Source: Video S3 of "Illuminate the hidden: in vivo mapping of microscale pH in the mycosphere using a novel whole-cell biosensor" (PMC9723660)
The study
The authors map pH around hyphae of the filamentous fungus Coprionopsis cinerea growing into agarose in a small dish, mainly with cyanobacterial cells (Synechocystis) engineered to carry a pH-sensitive fluorescent protein.

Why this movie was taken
It is an independent chemical measurement, made in a similar dish without the reporter cells. A pH-sensitive optode foil was glued to the dish bottom under a low-melt agarose pad (the bioreporter pads were set to pH 6.9), and a fungal inoculum was placed 1 mm from the foil. A detector unit imaged the foil once an hour during a 48-hour incubation; the clock is printed top left (0 to 47 h). The observed area is about 1.8 × 2.5 mm, 2.5 mm from the inoculum. It is a single panel in false colour showing pH, not a direct view of hyphae. Colour key, bottom right, from high to low pH: white (8.5), pale yellow, olive-yellow, orange, red, purple, blue, black (3.5).

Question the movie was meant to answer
Does the pH of the agarose change over time near the fungus, and if so when, where and by how much?

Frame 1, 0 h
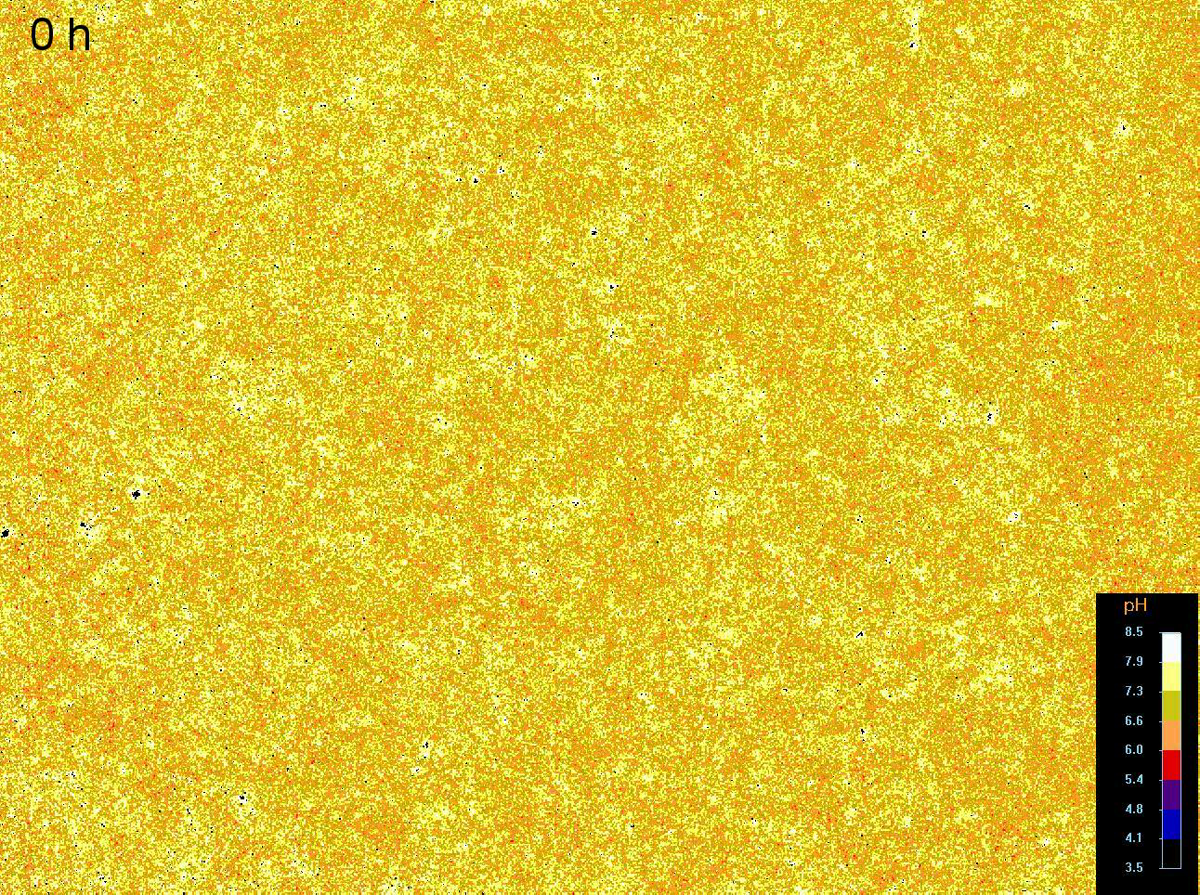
The system is a young mycelium of Coprionopsis cinerea and the agarose its hyphae are about to explore. Fungal hyphae grow at their tips. In fungi generally, plasma-membrane H⁺-ATPases pump protons out to drive nutrient uptake, while secreted organic acids, respired CO₂ and ammonium uptake can acidify the surroundings; using amino acids and releasing ammonia can do the opposite. The agarose carries these products away by diffusion, and its buffering limits the pH change. The foil beneath the pad reports the net result, not the hyphae themselves, so this experiment asks whether the colony alters pH 2.5 mm from its inoculum, and whether any change is local or spreads as a front.

At 0 h the agarose shows no clear sign of fungal influence: pH is near neutral throughout, averaging about 6.9–7.0 and mostly 6.6–7.3 with intermixed readings of about 6.0–7.9, in line with the 6.9 set for the bioreporter pads. One side margin reads about 0.1–0.15 units lower than the rest, which may be uneven foil response or a faint gradient; no hypha-shaped zone stands out. The fine mottling is probably sensor noise, and the isolated specks reading near 3.5, often ringed by high values, are more likely foil defects than acid pockets. Hyphae have probably not arrived, though the map cannot show that directly. This is the baseline.

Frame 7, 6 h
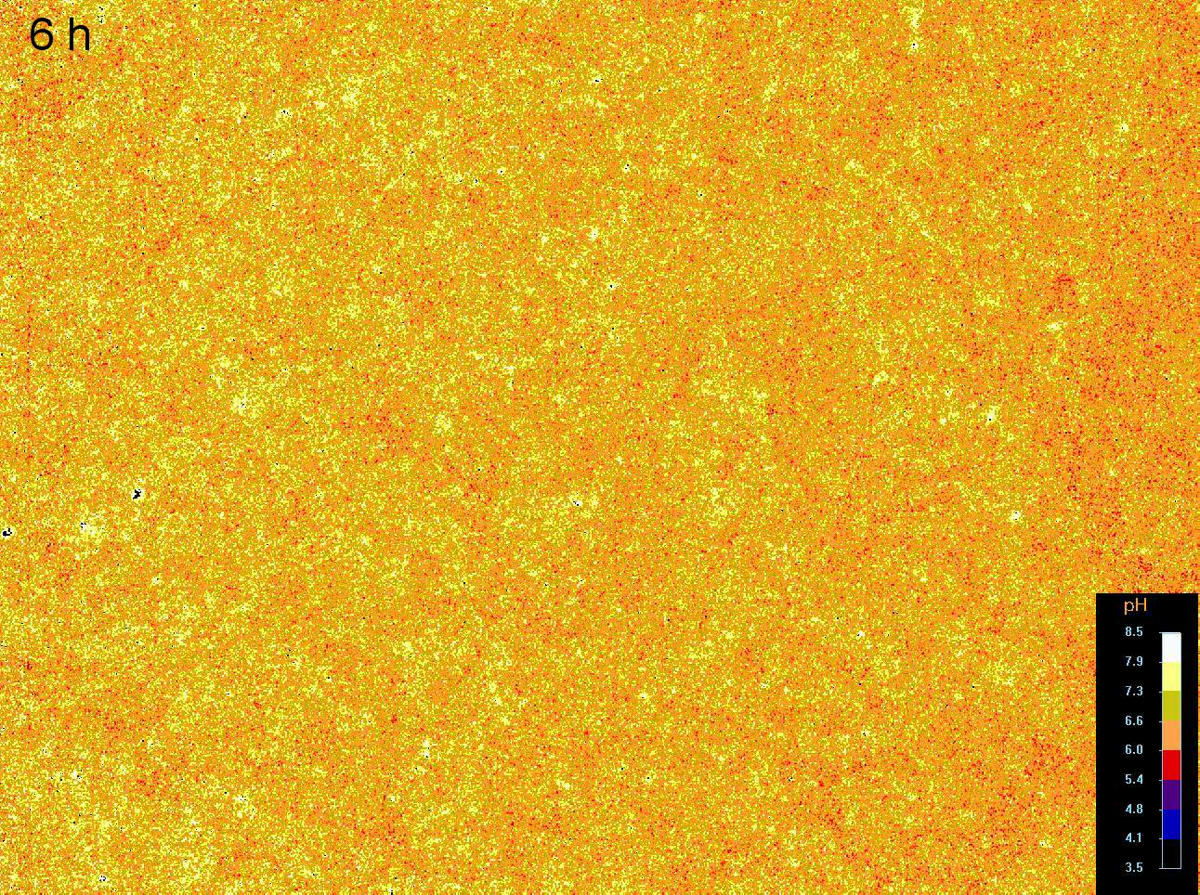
The agarose is acidifying slowly and broadly. Hour by hour the typical reading slides from about 6.6–7.3 toward 6.0–6.6, the average falls by about 0.3 units to 6.6–6.7, and scattered readings of 5.4–6.0 appear. The fall reaches the whole area at nearly the same rate, about 0.05 units per hour. The margin that was already lower at 0 h keeps a lead of just under 0.2 units, so its apparently widening low-pH zone is mostly a shared fall crossing a step of the scale over a pre-existing offset, which uneven foil response could produce.

No thread-like or tip-centred acid zone appears, so this looks like diffusing acidity rather than hyphae acidifying their immediate surroundings. Small acids or dissolved CO₂ can cross 2.5 mm of gel in roughly an hour or two, with buffering slowing the pH response, so the mycelium could be acting from a distance. The inoculum's direction is not marked, however, and CO₂ equilibration, pad settling or sensor drift could also produce such a gentle decline. A fungal cause remains unproven.

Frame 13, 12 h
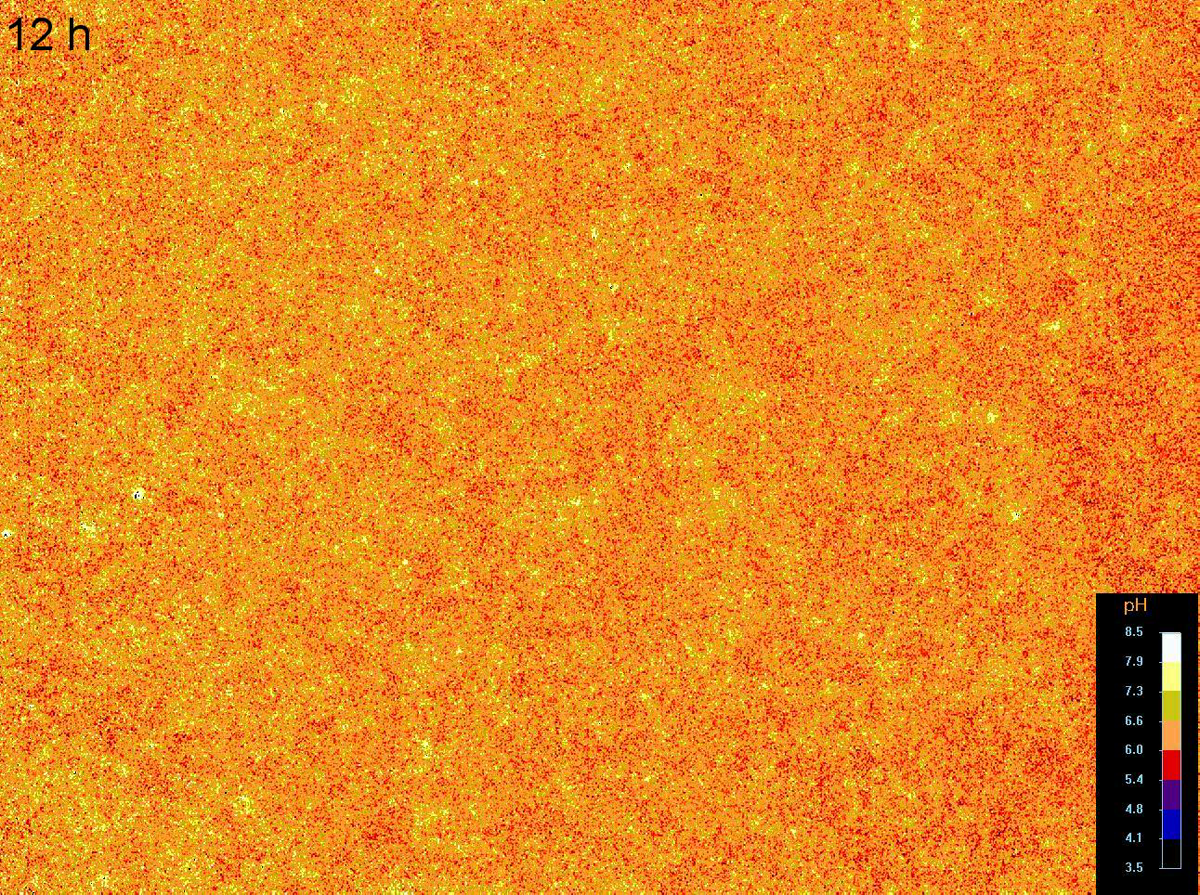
The agarose keeps acidifying without a pause, so the net acid load is still outrunning the gel's buffering. Most readings now fall at 6.0–6.6, those above 6.6 have thinned to scattered remnants, and readings of 5.4–6.0 are common everywhere. The average has probably dropped another few tenths of a unit since 6 h, in small hourly steps.

The side margin still leads, but the whole area falls almost in parallel, with no advancing front or hypha-shaped zone. That fits small acids or CO₂ spreading through the gel faster than they accumulate, probably from a mycelium still outside the view. Simple settling should be levelling off by now, and the continued fall weakens that explanation; slow sensor drift remains possible.

The near-3.5 specks have mostly vanished or turned high-reading as their surroundings acidified, which supports their being foil or scale artefacts rather than acid pockets.

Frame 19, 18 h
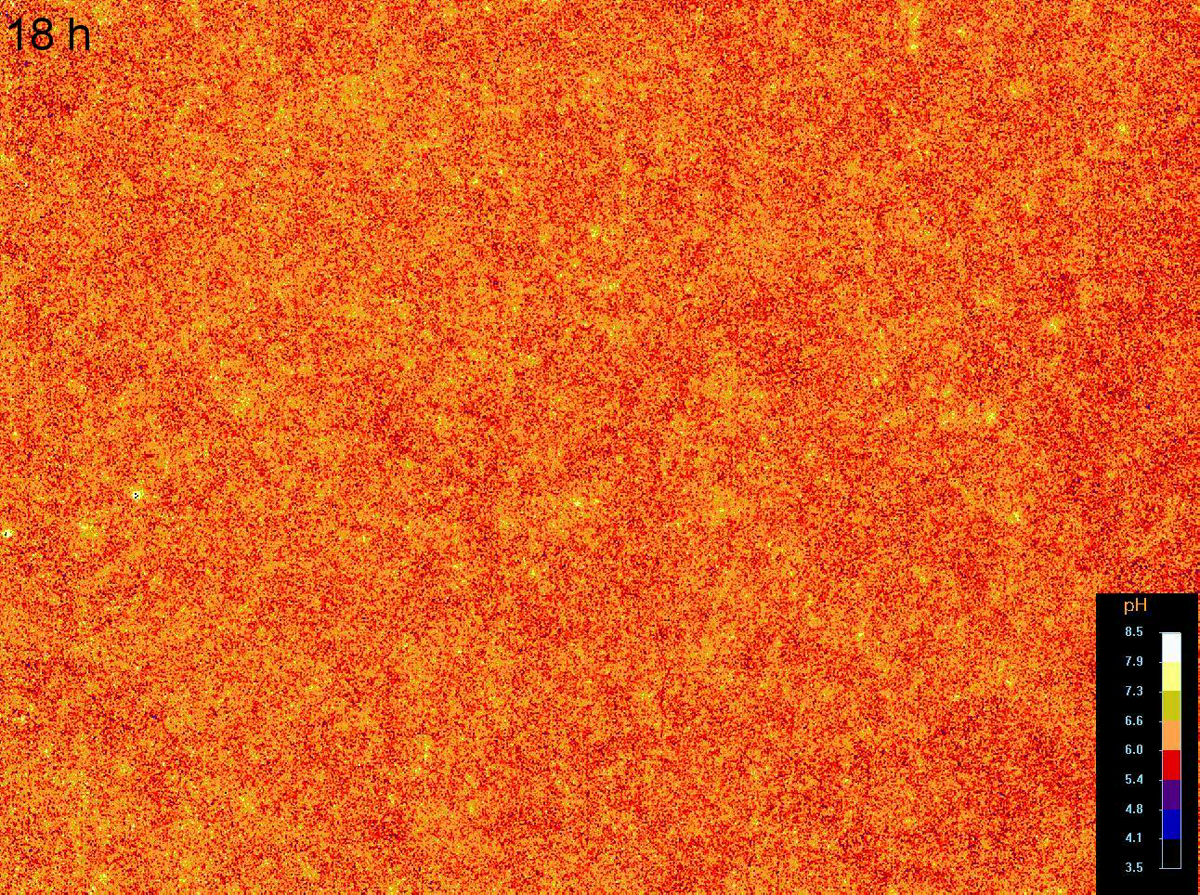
The agarose is still acidifying at a steady pace of just under 0.05 units per hour, and its average has reached about 6.05–6.1. Readings of 5.4–6.0 now intermingle with 6.0–6.6 throughout and make up about half of those along the leading side margin. Those above 6.6 survive mainly as small fixed spots, probably foil irregularities.

The gel shows no plateau, so a source must still be supplying acid if the change is chemical. Secreted protons or organic acids from an expanding mycelium would fit. CO₂ becomes a weaker acidifier near pH 6, where less of it dissociates, though respiration could still contribute. The gel's buffer is unknown, so acid output cannot be read from the slope, and steady sensor drift could mimic it.

The leading margin's advantage is shrinking slightly, from about 0.16 units at 12 h to about 0.12, so the interior is catching up. That is not what a growing acid source on that side would produce, and it fits a near-uniform fall over an offset in the foil or illumination. No hypha-shaped zone has appeared.

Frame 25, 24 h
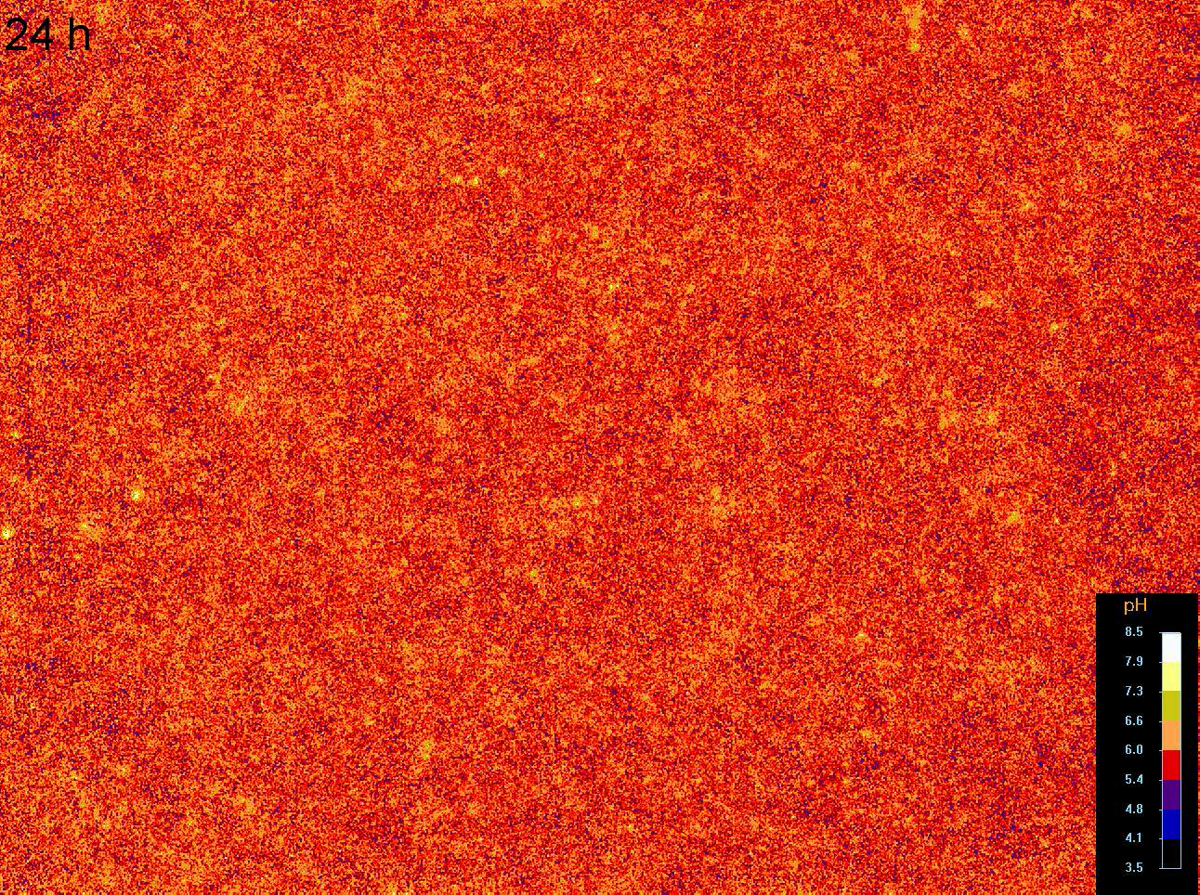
The gel continues to acidify, slightly more slowly at about 0.035–0.04 units per hour but with no levelling off, so any fungal acid supply is still outpacing buffering and diffusive loss. Readings of 5.4–6.0 have become the commonest class and those above 6.6 have shrunk to a few fixed spots. The average is now about 5.86, roughly one unit below the start. The first scattered 4.8–5.4 readings are probably the low tail of a noisy, falling average rather than separate acid pockets.

These lowest readings gather near both opposite side margins, but for different reasons. The original leading margin still averages slightly lower, by about 0.08 units, whereas the opposite margin barely differs in average and mainly scatters more. Neither pattern points to an acid source on one side; uneven illumination or foil response is likelier.

Proton pumping or organic acids such as oxalate, which many fungi secrete (PMC9666339), could carry the fall below pH 6. Respired CO₂ could do so too if the gel is barely buffered, and sensor drift is not excluded. No hypha-shaped zone is visible.

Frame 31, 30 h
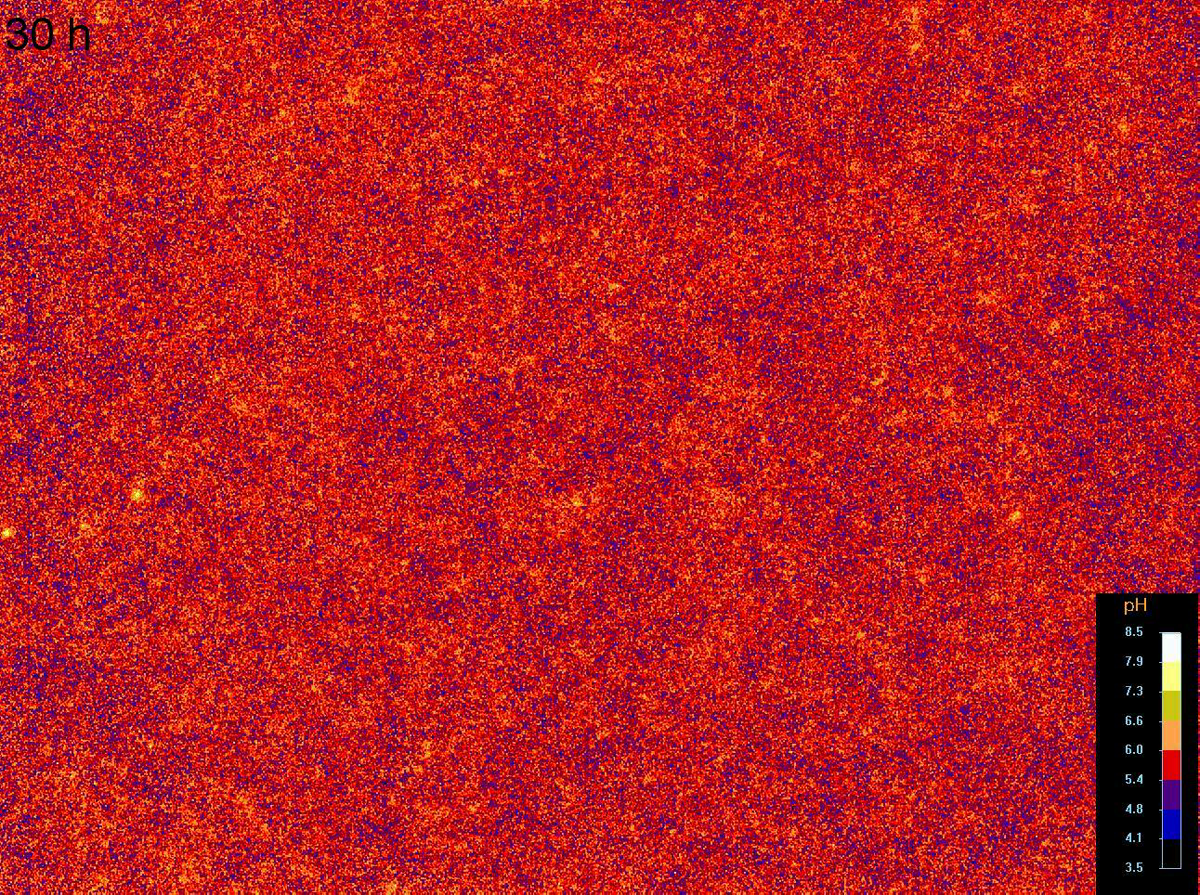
The agarose acidifies further and still shows no plateau, so if the change is chemical, acid is still arriving faster than the gel can absorb or lose it. Readings of 5.4–6.0 now dominate, those of 6.0–6.6 have thinned, and 4.8–5.4 has gone from rare to about a quarter of the area. The average is about 5.65, another 0.2 units lower. The low readings spread quickly after about 27 h mainly because the average is nearing a step of the scale; the average itself keeps falling at about 0.035–0.04 units per hour.

Both side margins are slightly lower, by less than 0.1 units, while the interior follows almost in parallel and the fixed high spots fall with their surroundings, as expected of a shared acid load over an uneven foil.

Hyphae could plausibly have reached this area by now: in a microfluidic device C. cinerea took about 20 h to reach a chamber roughly 1 mm away (PMC9224906), and in one companion reporter movie hyphae enter the view at about 24 h. No hypha-shaped zone marks an arrival here. Bands wider than about 40 µm would show if they differed by about 0.1 units, but planar foils typically resolve no finer than about 150 µm (PMC9224906), so acid hugging single hyphae could be missed. Sensor drift still cannot be excluded.

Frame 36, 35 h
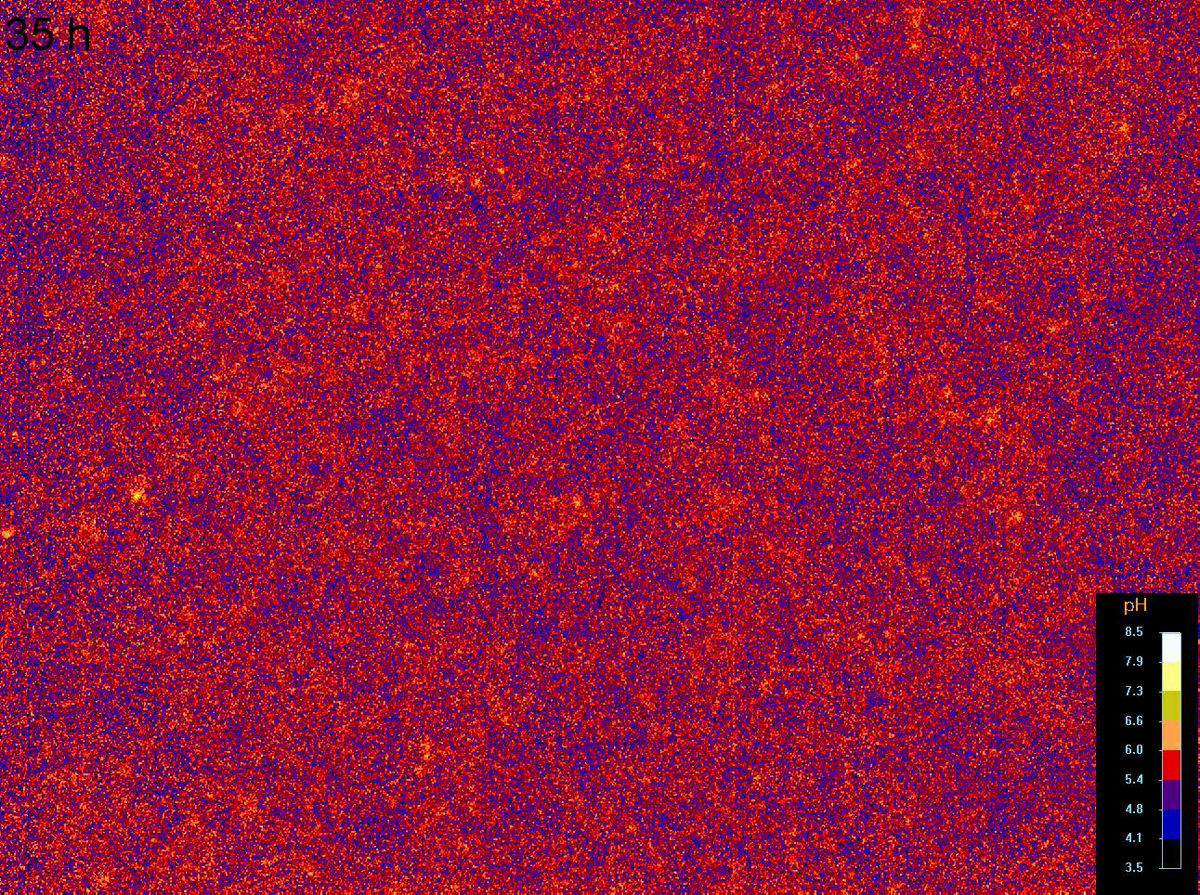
The agarose is still acidifying, and if the change is chemical, net acid supply has not slackened: the fall since 30 h runs at about 0.04 units per hour. Readings of 4.8–5.4 have become about as common as 5.4–6.0, those of 6.0–6.6 have thinned to scattered points, and 4.1–4.8 now appears as fine specks. The average is about 5.4, another 0.2 units down and roughly 1.5 below the start. The fall proceeds hour by hour, with no sudden step.

The interior has nearly caught up with the margin that led from the start, which is now only about 0.06 units lower, while the opposite margin has slipped about as far below the interior. No front or distinct hypha-shaped zone is visible, so the acid load still looks shared through the gel. The wide scatter of neighbouring readings makes single values uncertain, so the average is the safer guide.

Secreted protons or organic acids remain plausible, and so does CO₂: in a barely buffered gel, respired CO₂ at around one percent could bring pH near 5. Sensor drift also remains possible.

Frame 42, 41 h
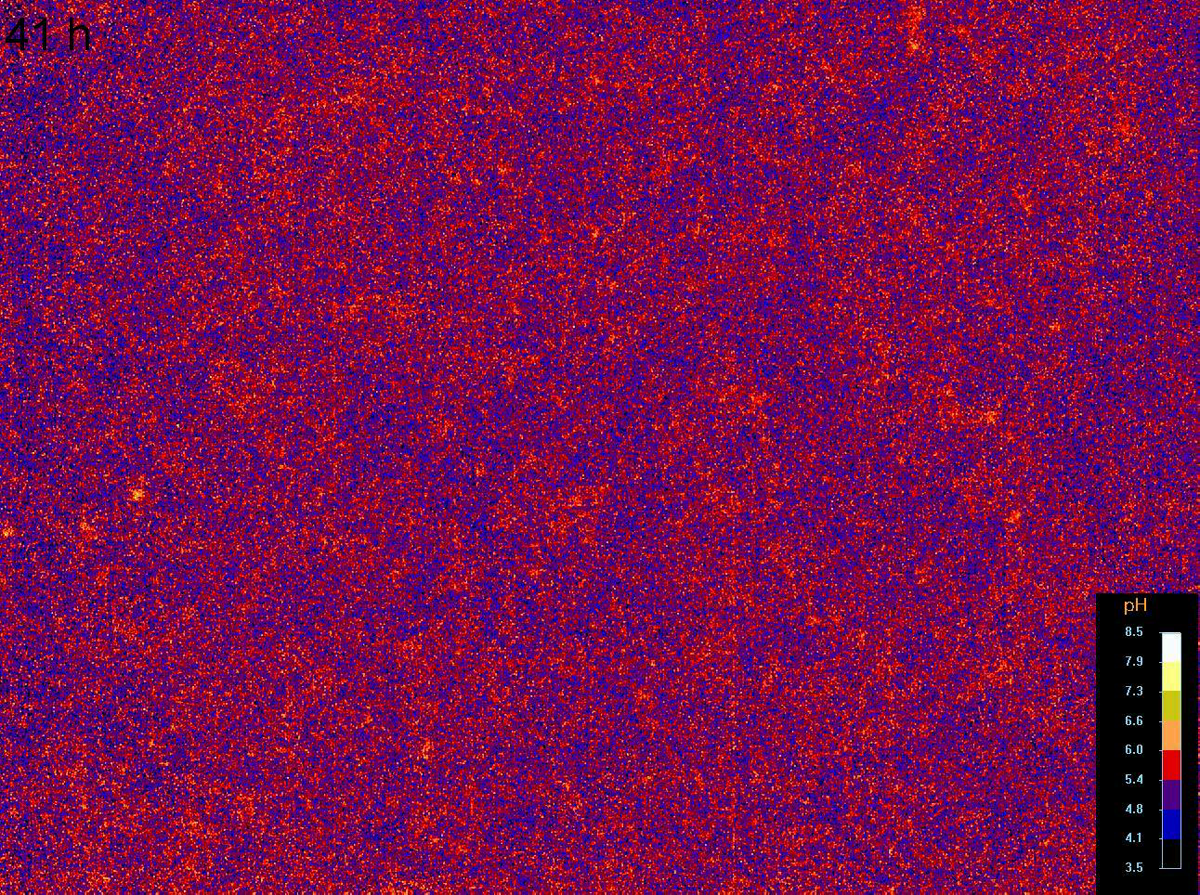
The agarose keeps acidifying across the area, but the fall has slowed. From about 36 h the hourly drop shrinks from about 0.04 to about 0.02 units, everywhere together and without becoming a plateau, so if the change is chemical, acid supply still exceeds buffering and diffusive loss. Readings of 4.8–5.4 have edged ahead of 5.4–6.0, and 4.1–4.8 has spread from fine specks to a more common component. The average is about 5.3, another 0.13 units down.

pH is logarithmic, so a smaller step need not mean less acid: this fall raises free protons about 1.35-fold, and in absolute terms they rise only slightly more slowly than between 30 and 35 h. With CO₂ alone in unbuffered gel, it would take about 1.8 times more dissolved CO₂. Respiration from a growing mycelium could supply this, as could secreted protons or organic acids. Stronger buffering near this pH or a foil nearing the end of its range could also slow the reading; the map cannot separate these or exclude drift.

The side margins remain lower by less than 0.1 units. Fixed high spots persist, and no hypha-shaped zone appears.

